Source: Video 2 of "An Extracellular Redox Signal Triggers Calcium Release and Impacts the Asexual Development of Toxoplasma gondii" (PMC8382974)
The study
The authors ask how changes in redox outside the host cell affect Toxoplasma tachyzoites growing inside human foreskin fibroblasts, using fluorescent calcium and redox sensors in live parasites.

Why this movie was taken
It is one of several live recordings of intracellular parasites given hydrogen peroxide, here at a low multiplicity of infection (MOI 1). The parasites are type I RH tachyzoites expressing GFP and the red calcium sensor jRCaMP1b as two separate proteins (RH-GFP-T2A-jRCaMP1b). Left panel: GFP (green), used as a reference for movement. Middle: jRCaMP1b (red, brighter when parasite cytosolic calcium rises). Right: merge. The host cell is not labelled. 100 µM H2O2 was added to the well at 00:45. Widefield microscopy, 60x oil objective, 37°C. The printed clock (minutes:seconds) runs from 00:00 to 04:33 over 92 frames, about 3 s per frame. Scale bar 5 µm.

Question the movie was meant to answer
Does H2O2 added outside the host cell change the calcium signal or the behaviour of the parasites inside it, and if so, when?

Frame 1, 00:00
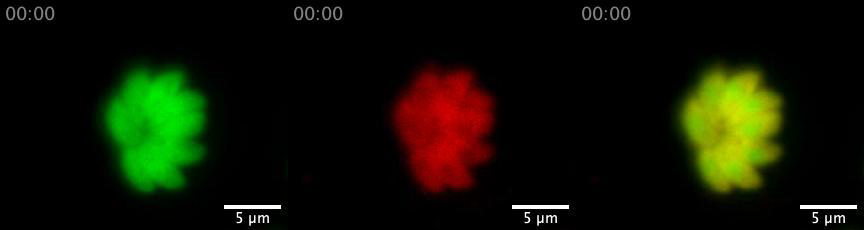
A clone of Toxoplasma tachyzoites sits inside one parasitophorous vacuole, a membrane-bound compartment within the unlabelled fibroblast. The parasites form a rosette about 10 µm across, their free ends splaying outward like petals. This is the usual product of repeated synchronous division, in which daughters stay joined at their basal ends around a residual body and point their apical, secretory ends outward. I count roughly ten lobes at the edge, but the overlapping cells in widefield prevent an exact number.

In other work, replicating tachyzoites keep cytosolic calcium low. A rise, often downstream of the kinase PKG, activates calcium-dependent kinases that drive microneme secretion, including a perforin-like protein that breaks the vacuole membrane, and actin-myosin motility, so the parasites egress. The experiment asks whether peroxide outside the host can trigger that pathway. It must first pass, or signal through, the host and its antioxidants, the vacuole membrane and the parasite's own defences.

Peroxide is still 45 s away. The parasites appear quiescent: the rosette is compact and intact, and jRCaMP1b is moderate and similar across it, with no parasite flaring. The slightly brighter middle probably reflects stacked cells. This is the baseline, although one frame gives neither absolute calcium nor proof of immobility.

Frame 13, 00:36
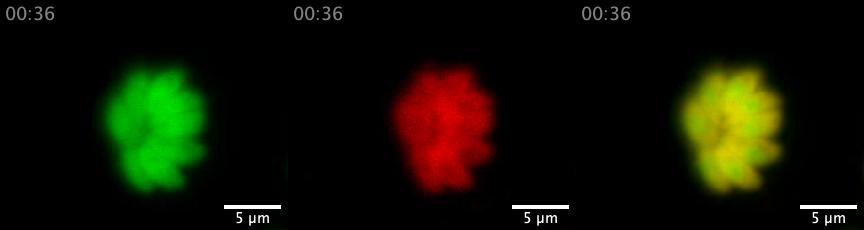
The parasites stay quiescent through these 36 s without added peroxide. Every lobe of the rosette keeps its place and outline in the GFP reference, so no tachyzoite is gliding, twisting or pulling away from its sisters. This is the immobility a single frame could not show, and it fits parasites whose egress motor is off.

jRCaMP1b creeps up by about 6% while GFP fades by about 6%, fastest in the first 15 s and evenly over centre and edge. No individual parasite flashes and no wave passes between them. Part of the apparent gain relative to GFP is therefore GFP bleaching. The rest could be a small rise in resting calcium, perhaps as the cells settle under illumination. Blue light alone is a less likely cause, since jRCaMP1b did not photoswitch in other work (PMC4846379). I would not call it signalling. It does mean the baseline drifts: a peroxide response after 00:45 should be faster or larger than this creep, or come with movement.

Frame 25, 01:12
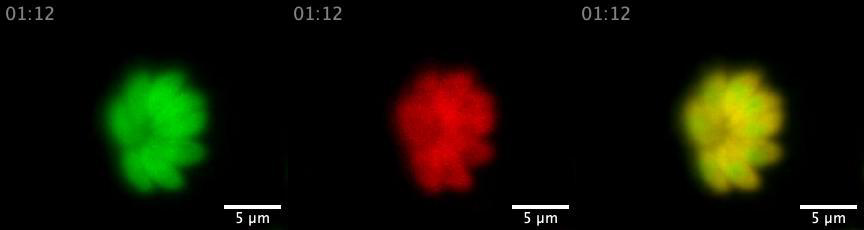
The parasites have not visibly responded in the first 27 s after peroxide was added at 00:45. jRCaMP1b shows no step or flash at the addition, and no single tachyzoite brightens ahead of its sisters. Its small fluctuations stay within the slow baseline drift. In the GFP reference every lobe keeps its position and the rosette stays closed, so there is no sign that motility has been switched on.

This silence argues against an immediate calcium release on contact with peroxide. In other work, calcium ionophores raise parasite calcium within seconds, so a slower route is plausible here. Peroxide must mix through the well, and host peroxiredoxins, glutathione peroxidases and catalase probably consume much of what enters the fibroblast. The parasite's own antioxidants, or a slow signalling step upstream of calcium, could add further delay. These frames cannot separate a lag from a failure to respond; only the coming minutes can.

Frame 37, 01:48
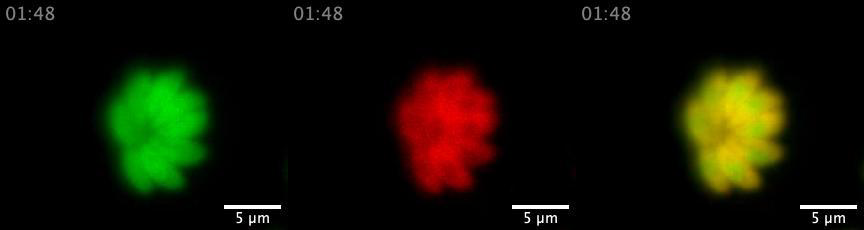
The parasites remain quiescent 63 s after peroxide was added. jRCaMP1b shows no flash, wave or lasting rise in any tachyzoite, and every lobe of the rosette keeps its place in the GFP reference, so the sisters are still joined and not gliding. By 01:48 the gaps between neighbouring parasites look slightly crisper, but they do so in GFP as well as the sensor, which points to a small focus shift rather than to calcium differences between cells.

A full minute of silence makes simple mixing in the well a less likely sole cause of the delay. Probably the host's and parasite's antioxidants are still holding peroxide below an effective level, or a slow step upstream of calcium, such as a build-up of oxidised thiols, has not reached threshold. Neither is visible here, because jRCaMP1b reports calcium and not redox state. A complete lack of response to this dose also remains possible.

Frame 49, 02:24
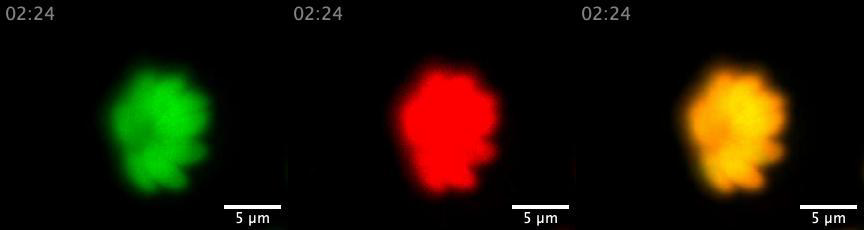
The parasites now raise their cytosolic calcium, roughly a minute and a half after peroxide was added. jRCaMP1b keeps its slow drift through 02:09, begins to accelerate at 02:12, climbs clearly by 02:18 and fills the display over about half of the rosette by 02:24. The true level in the middle is then hidden, but the dimmer edge is still readable and is still rising, at about 1.7 times its earlier ratio to GFP. GFP rises by only 2-3%, too little for focus or thickness to be the cause.

A long silence followed by a steep rise suggests a threshold: oxidation, or a signal from the stressed host, probably builds until calcium release feeds on itself. The source could be the parasite's ER or entry from host cytosol. The lobes where timing can be read all pass a 20% rise within about 5 s of each other, without a resolvable wave. They may share one trigger or pass calcium through connections at the residual body; other work shows an actin network that links sisters and exchanges material (PMC5375643), though not calcium.

Yet the rosette remains closed and every lobe holds its place, so calcium has risen before any visible motility or egress.

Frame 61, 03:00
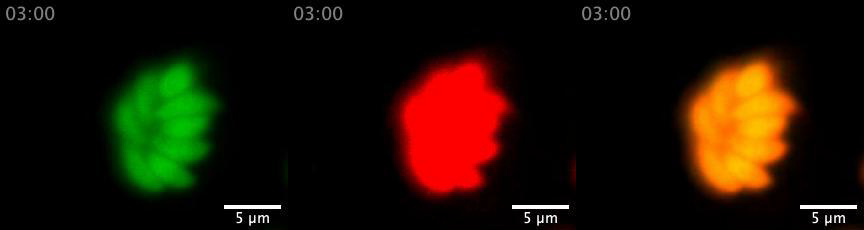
The parasites now begin to move while their calcium is high, which suggests that the rise has switched on the egress motor. jRCaMP1b is saturated in the middle, but the readable edge peaks near 02:36 at about three times the resting ratio to GFP and falls to about 2.5 times by 03:00. Calcium has probably passed its peak, although sensor bleaching could add to the fall.

From about 02:36 the GFP reference resolves individual elongated tachyzoites. By 02:48 one at the rosette's edge has pushed out by about 0.7 µm; by 03:00 it and a neighbour project by about 1 µm, the neighbour with a pointed tip, while the far side draws in by only 0.3-0.4 µm. Movement therefore trails the onset at 02:12 by about 35 s. That order fits calcium-dependent kinases driving adhesin secretion and actin-myosin motility, neither of which is seen directly. The sharper outlines could reflect sisters loosening, since calcium ionophore collapses the actin network between them before egress in other work (PMC5375643); a focus change could contribute.

A weak jRCaMP1b signal also grows at the border of the field from about 02:27 and keeps growing as the rosette's edge dims. It is probably parasites just outside the view, with calcium rising at nearly the same time.

No parasite has left the cluster, so this is early motility, not egress. The unlabelled vacuole membrane may or may not be intact.

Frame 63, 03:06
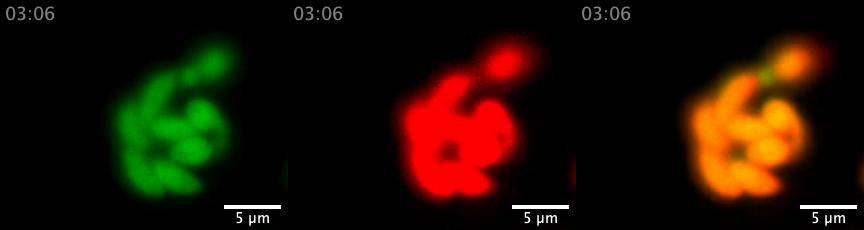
The tachyzoites are now breaking up their rosette, and the first has moved out of it, about 2 min 20 s after peroxide and some 50 s after calcium began to rise. At 03:03 gaps open between sisters; by 03:06 one cell extends well beyond the cluster. If it is the cell that sat at that edge, it covered roughly 3 µm in 3 s, a speed typical of actin-myosin gliding and too directed for passive drift.

Its narrow rear, seen in GFP, may mark a parasite squeezing through a tight opening, as egressing tachyzoites do in other work, or two overlapping cells. The weak sensor signal there need not mean low calcium: GFP trails and jRCaMP1b leads, as expected if the channels were exposed in turn.

Other sisters reorient, and one seems to curve along the cluster's edge, perhaps still confined by membrane. jRCaMP1b stays at about twice its resting ratio to GFP, below its peak. Egress has probably begun, though neither vacuole nor host rupture is visible.

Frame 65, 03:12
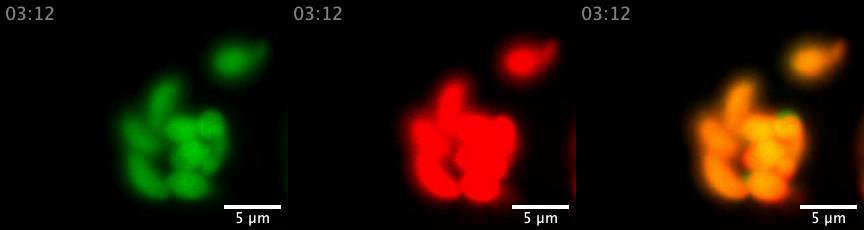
The first tachyzoite has now separated completely from its sisters, with a clear dark gap behind it by 03:09, so the narrow link at 03:06 was not a lasting attachment. Its advance then slows: the body moves about 1.5 µm by 03:09 and hardly at all by 03:12, when it looks rounder with a thin process at its outward end. It may be pushing its apical end through a tight opening, perhaps in the host cytoskeleton or plasma membrane, but tilting out of the focal plane could give the same shape. Whether it has left the fibroblast is unknown, since the host is unlabelled.

The remaining sisters are active but still clustered. By 03:12 they reshuffle quickly, a cleft opens through the middle, and the elongated cell nearest the exit turns. jRCaMP1b is still saturated across the cluster, yet only one cell has left. High calcium probably permits motility, while freedom from sisters and access to an opening decide who leaves first. The escaped cell is dimmer in both channels, so its calcium has not clearly fallen.

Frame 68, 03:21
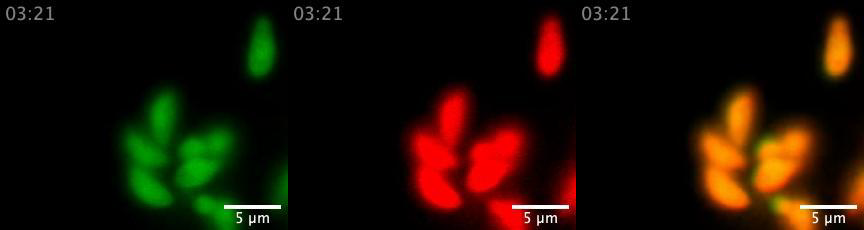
The leading tachyzoite passes around a bend and comes into focus. Between 03:12 and 03:15 its blurred rear body shrinks while the thin process ahead of it swells, with a junction between them that hardly moves. By 03:18 nearly all the cell is beyond that point, and by 03:21 it is a straight, sharp teardrop that has almost stopped. The parasite may be pulled by its motor through a hole in host membrane or cytoskeleton. It may equally be climbing out of a deeper plane along a curved path: the body goes from blurred to sharp, and at 03:15 it looks bent rather than tightly pinched. The movie does not decide between them.

The remaining sisters now disperse. The cell curving along the edge blurs by 03:15, and a dim cell reappears on that side by 03:18. The stacked cells spread apart, and by 03:21 another tachyzoite leaves by a second exit, at roughly a right angle to the first. Escape therefore uses more than one direction, which suggests the vacuole no longer confines them.

Another tachyzoite enters from the border of the field, across a gap from the cluster that stays dark until 03:18, so it is not one of these sisters. A neighbouring group has probably dispersed at about the same time.

Three sisters barely move. In the leader and the two of them that can be read, jRCaMP1b is similar, about 1.8-1.9 times its resting ratio to GFP, so calcium level alone does not set departure time.

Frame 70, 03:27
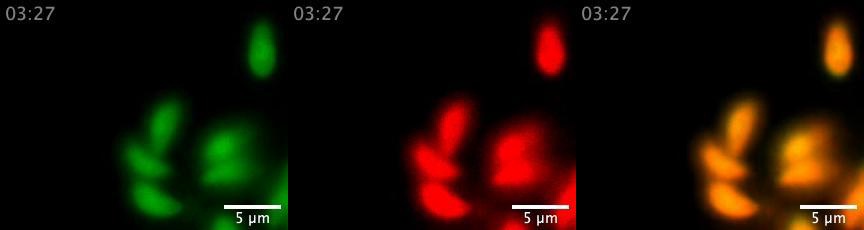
The parasites continue to disperse, and two remaining sisters, between the two exits, now pull away from the three on the far side of the old rosette. Their inner ends retreat about 2 µm over these 6 s, slower than the leader's first dash, and the gap down the rosette's centre widens. By 03:27 both are blurred, so they are probably also climbing or diving out of the focal plane. The tachyzoite that took the second exit has almost left the field, while the one that came in from outside still lies at the border.

The three slow sisters shift together by about 1 µm, keeping nearly the same arrangement. Since the leader's rear stays put, this is not stage drift. Gliding would more likely separate them, so they may be carried as the host cytoplasm or vacuole collapses. The leader has paused outside the cluster, its tip less distinct.

jRCaMP1b stays raised in fast, slow and paused cells alike. The leader and two of the slow sisters now fall largely within the display range and have similar ratios to GFP, about 1.8-1.9 times rest. Motility therefore varies between sisters without an obvious difference in calcium, although brief or local changes could be missed.

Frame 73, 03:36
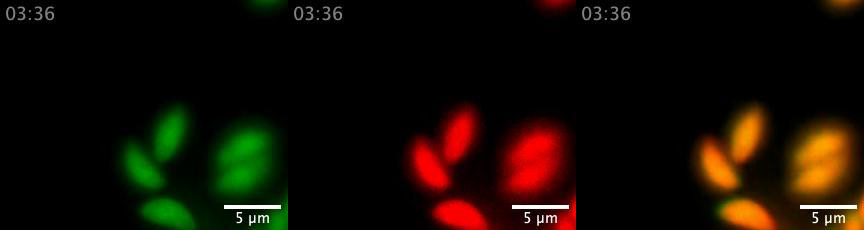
The tachyzoites continue to scatter, with the leader moving in a stop-and-go pattern. Its pause ends just after 03:27: the rear travels roughly 5-6 µm by 03:33, near 1 µm/s, then barely moves by 03:36, with only its trailing end still in view. It advances narrow end first, as expected of a parasite led by its apical end. This burst-and-pause pattern fits actin-myosin gliding with intermittent adhesion, although an unseen obstacle could also stop it.

Among the three slow sisters, the one nearest the second exit leaves the others, moving about 1.5 µm, mostly by 03:33. The other two pivot slightly and begin to part by 03:36, so individual motility now contributes, beyond the passive carriage I suggested earlier.

The pair between the exits also retreats about 1.5 µm, side by side. Both sharpen again, so they have not continued out of focus. They may be moving in parallel or remain linked.

Calcium has partly recovered. jRCaMP1b is still bright, but its ratio to GFP has fallen from about three times rest at the peak to about 1.9 times, more than half of the way back. Bleaching of the sensor could account for some of the fall. Motility thus continues after the peak has passed.

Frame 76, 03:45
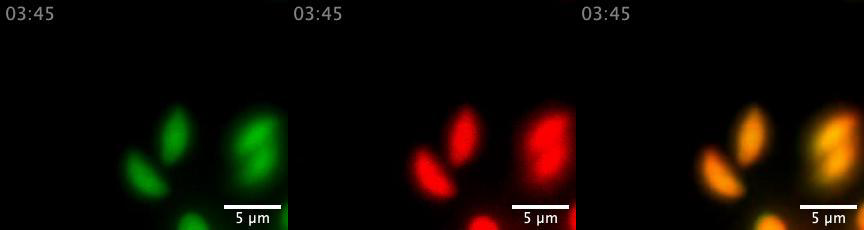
The tachyzoites keep leaving, each on its own schedule. The sister nearest the second exit moves in bursts: it turns and advances about 1.5 µm by 03:39, pauses until 03:42, then moves again until only its trailing end is in view at 03:45. A turn with stop-and-go travel fits gliding along a curved path, so the leader's rhythm was not unique. The leader itself creeps out of the field.

The pair between the exits advances 1-2 µm and swings to a steeper angle. The member nearer the old rosette moves farther and slides partly alongside its sister, which argues against the rigid link I left open, though loose contact or shared surroundings could still hold them together.

The last two slow sisters mostly pivot and drift slightly apart. One shows a sharper outward tip, possibly its apical end, but has not clearly launched.

jRCaMP1b now holds steady in these two sisters, at about 1.8-1.9 times its resting ratio to GFP, so the fall from the peak has levelled off. The pair's merged signal shifts toward GFP because GFP brightens while the sensor holds. This probably reflects focus or overlap, and is not evidence of further calcium recovery.

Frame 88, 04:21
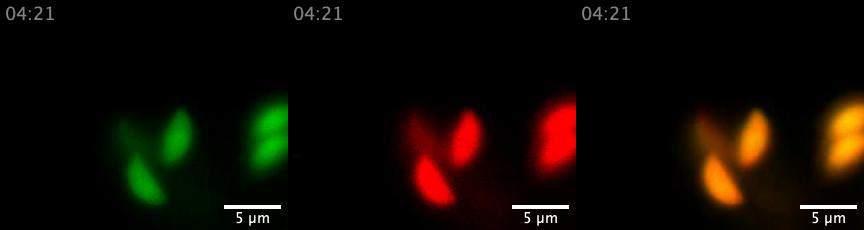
The exodus slows: the four tachyzoites left in clear view now mostly pivot in place. jRCaMP1b stays on its plateau, about twice its resting ratio to GFP, two minutes after the rise, so calcium appears still elevated but no longer near its peak. The sister at the second exit is gone by 03:51. The pair between the exits advances about 1-2 µm by 03:57, then stalls and swings back to a side-by-side stance. Such rocking without progress suggests an active motor lacking a productive grip, or parasites held by host remnants.

Of the two slow sisters, one rocks back and forth. The other shortens and shows a pointed tip at 04:09, is still rounded at 04:15, then is elongated again by 04:21. Because this reverses in place, tipping or twirling is more likely than passage through a constriction.

From 03:48 a faint haze spreads over the space the rosette left, and from 04:18 a dim, blurred cell lies beside the two sisters. These are probably parasites above or below focus, either sisters or arrivals from outside the field, so cells lost from view have not necessarily left the area. Their relative calcium cannot be judged at that depth.

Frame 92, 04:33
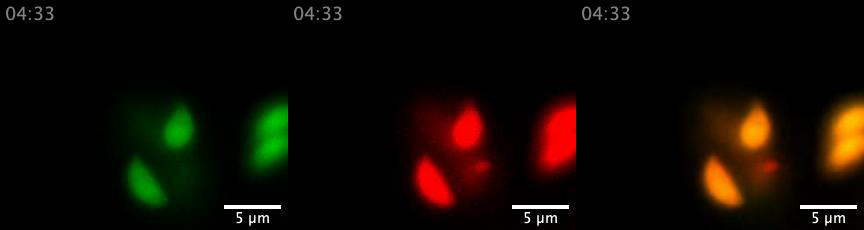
The remaining tachyzoites stay active without getting away, and their calcium stays on the same plateau. One slow sister shortens from about 5 to 4 µm, mainly between 04:24 and 04:30: its inner end draws in while its pointed, probably apical, end stays put. At 04:27 GFP still shows that inner end after jRCaMP1b has lost it, as sequential exposure would produce. A second shortening at this site favours a parasite tipping or twirling; in other work twirling tachyzoites stand upright on their posterior end (PMC11631758). Its neighbour barely moves, and the pair edges outward, still side by side.

The dim neighbouring cell fades into haze, probably deeper out of focus. A small jRCaMP1b-only spot at 04:33 could be a passing parasite's tip caught in one exposure, but one frame cannot show a calcium event.

jRCaMP1b remains at about twice its resting ratio to GFP over two minutes after its rise. It has come down from a peak near three times rest but shows no further fall, so recovery is partial. Overall, peroxide was followed by delay, calcium rise, motility and dispersal. Without an untreated vacuole here, that order supports a peroxide effect but does not prove it.

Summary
Tachyzoites dividing inside a vacuole stay joined as a rosette, with egress machinery idle while cytosolic calcium is low. In other work, a calcium rise activates kinases that drive microneme secretion and actin-myosin gliding.

Here the clone was quiet before peroxide (00:00–00:45) and for nearly 90 s after it, with only slow jRCaMP1b drift that did not change at the addition. The sensor began to climb at 02:12 in all sisters that could be read, with almost no GFP change, so calcium rose in the parasites. It peaked near 02:36 at about three times its resting ratio to GFP, fell to about 1.9 times by 03:36 and then held to 04:33: a partial recovery, part of which may be bleaching. Movement followed from about 02:48. The rosette opened at 03:03, and one parasite was clear of its sisters by 03:09. Another left by 03:21, at roughly a right angle to the first. Dispersal continued in bursts and pauses until about 03:50; the four parasites still in clear view then mostly pivoted or rocked in place. Parasites just outside the field probably raised calcium from about 02:27, and one entered the view by 03:21. Vacuole and host rupture were not visible.

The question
The movie answers partly. On timing it is clear: no response at 01:12 or 01:48, a calcium rise about 90 s after peroxide (02:12–02:24), movement about two minutes after (02:48–03:00), and break-up with the first departure at 03:03–03:09. Calcium rising before movement fits calcium-triggered egress.

On cause it is suggestive only. There is no vehicle-treated or calcium-blocked control here or in the two companion recordings. Those recordings do bear on it. In Supplementary Video 1 a vacuole given the same dose showed only a slow drift of the sensor and stayed closed for almost six minutes, until ionophore was added. Imaging light alone therefore did not cause egress there, but neither did peroxide within that time. At high MOI (Supplementary Video 3) the sensor began to rise within about 10 s of peroxide, while dispersal came only about four minutes after it. The response to peroxide is thus variable in both delay and outcome. Nor does the movie show whether peroxide reached the parasites or acted through the host. Leaving the vacuole is probable, but leaving the fibroblast is unproven because the host is unlabelled.

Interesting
1. The sisters switched together after a long lag, and parasites beyond the field probably responded within about 15 s of them. This could mean an oxidation threshold, a host signal, or a trigger shared through the connections between sisters; a separate group responding would favour a trigger from outside the vacuole. The lag is clear; its cause is a guess. Varying peroxide dose and host catalase, imaging a redox sensor alongside calcium, and inhibiting PKG would separate these. A wider field and photobleaching across the connections would test coupling.

2. The parasites left at different times although the leader and slow sisters had similar jRCaMP1b ratios once they could be read, and most movement came after the peak. Calcium may permit motility while attachment, orientation or exit access sets departure. I am confident about the staggering, fairly so about similar calcium after 03:21, but not about the peak, which was saturated in the cell bodies. Unsaturated ratio imaging would test the peak. Washing peroxide out would show whether the lasting plateau needs it, perhaps because peroxide impairs calcium pumping.

3. The leader's body passed a nearly fixed junction at 03:12–03:18. It may have crossed a tight host opening, but it also came into focus and looked bent rather than pinched, so climbing along a curve fits as well. Labelled vacuole membrane, host plasma membrane and host actin, imaged in 3D, would decide.

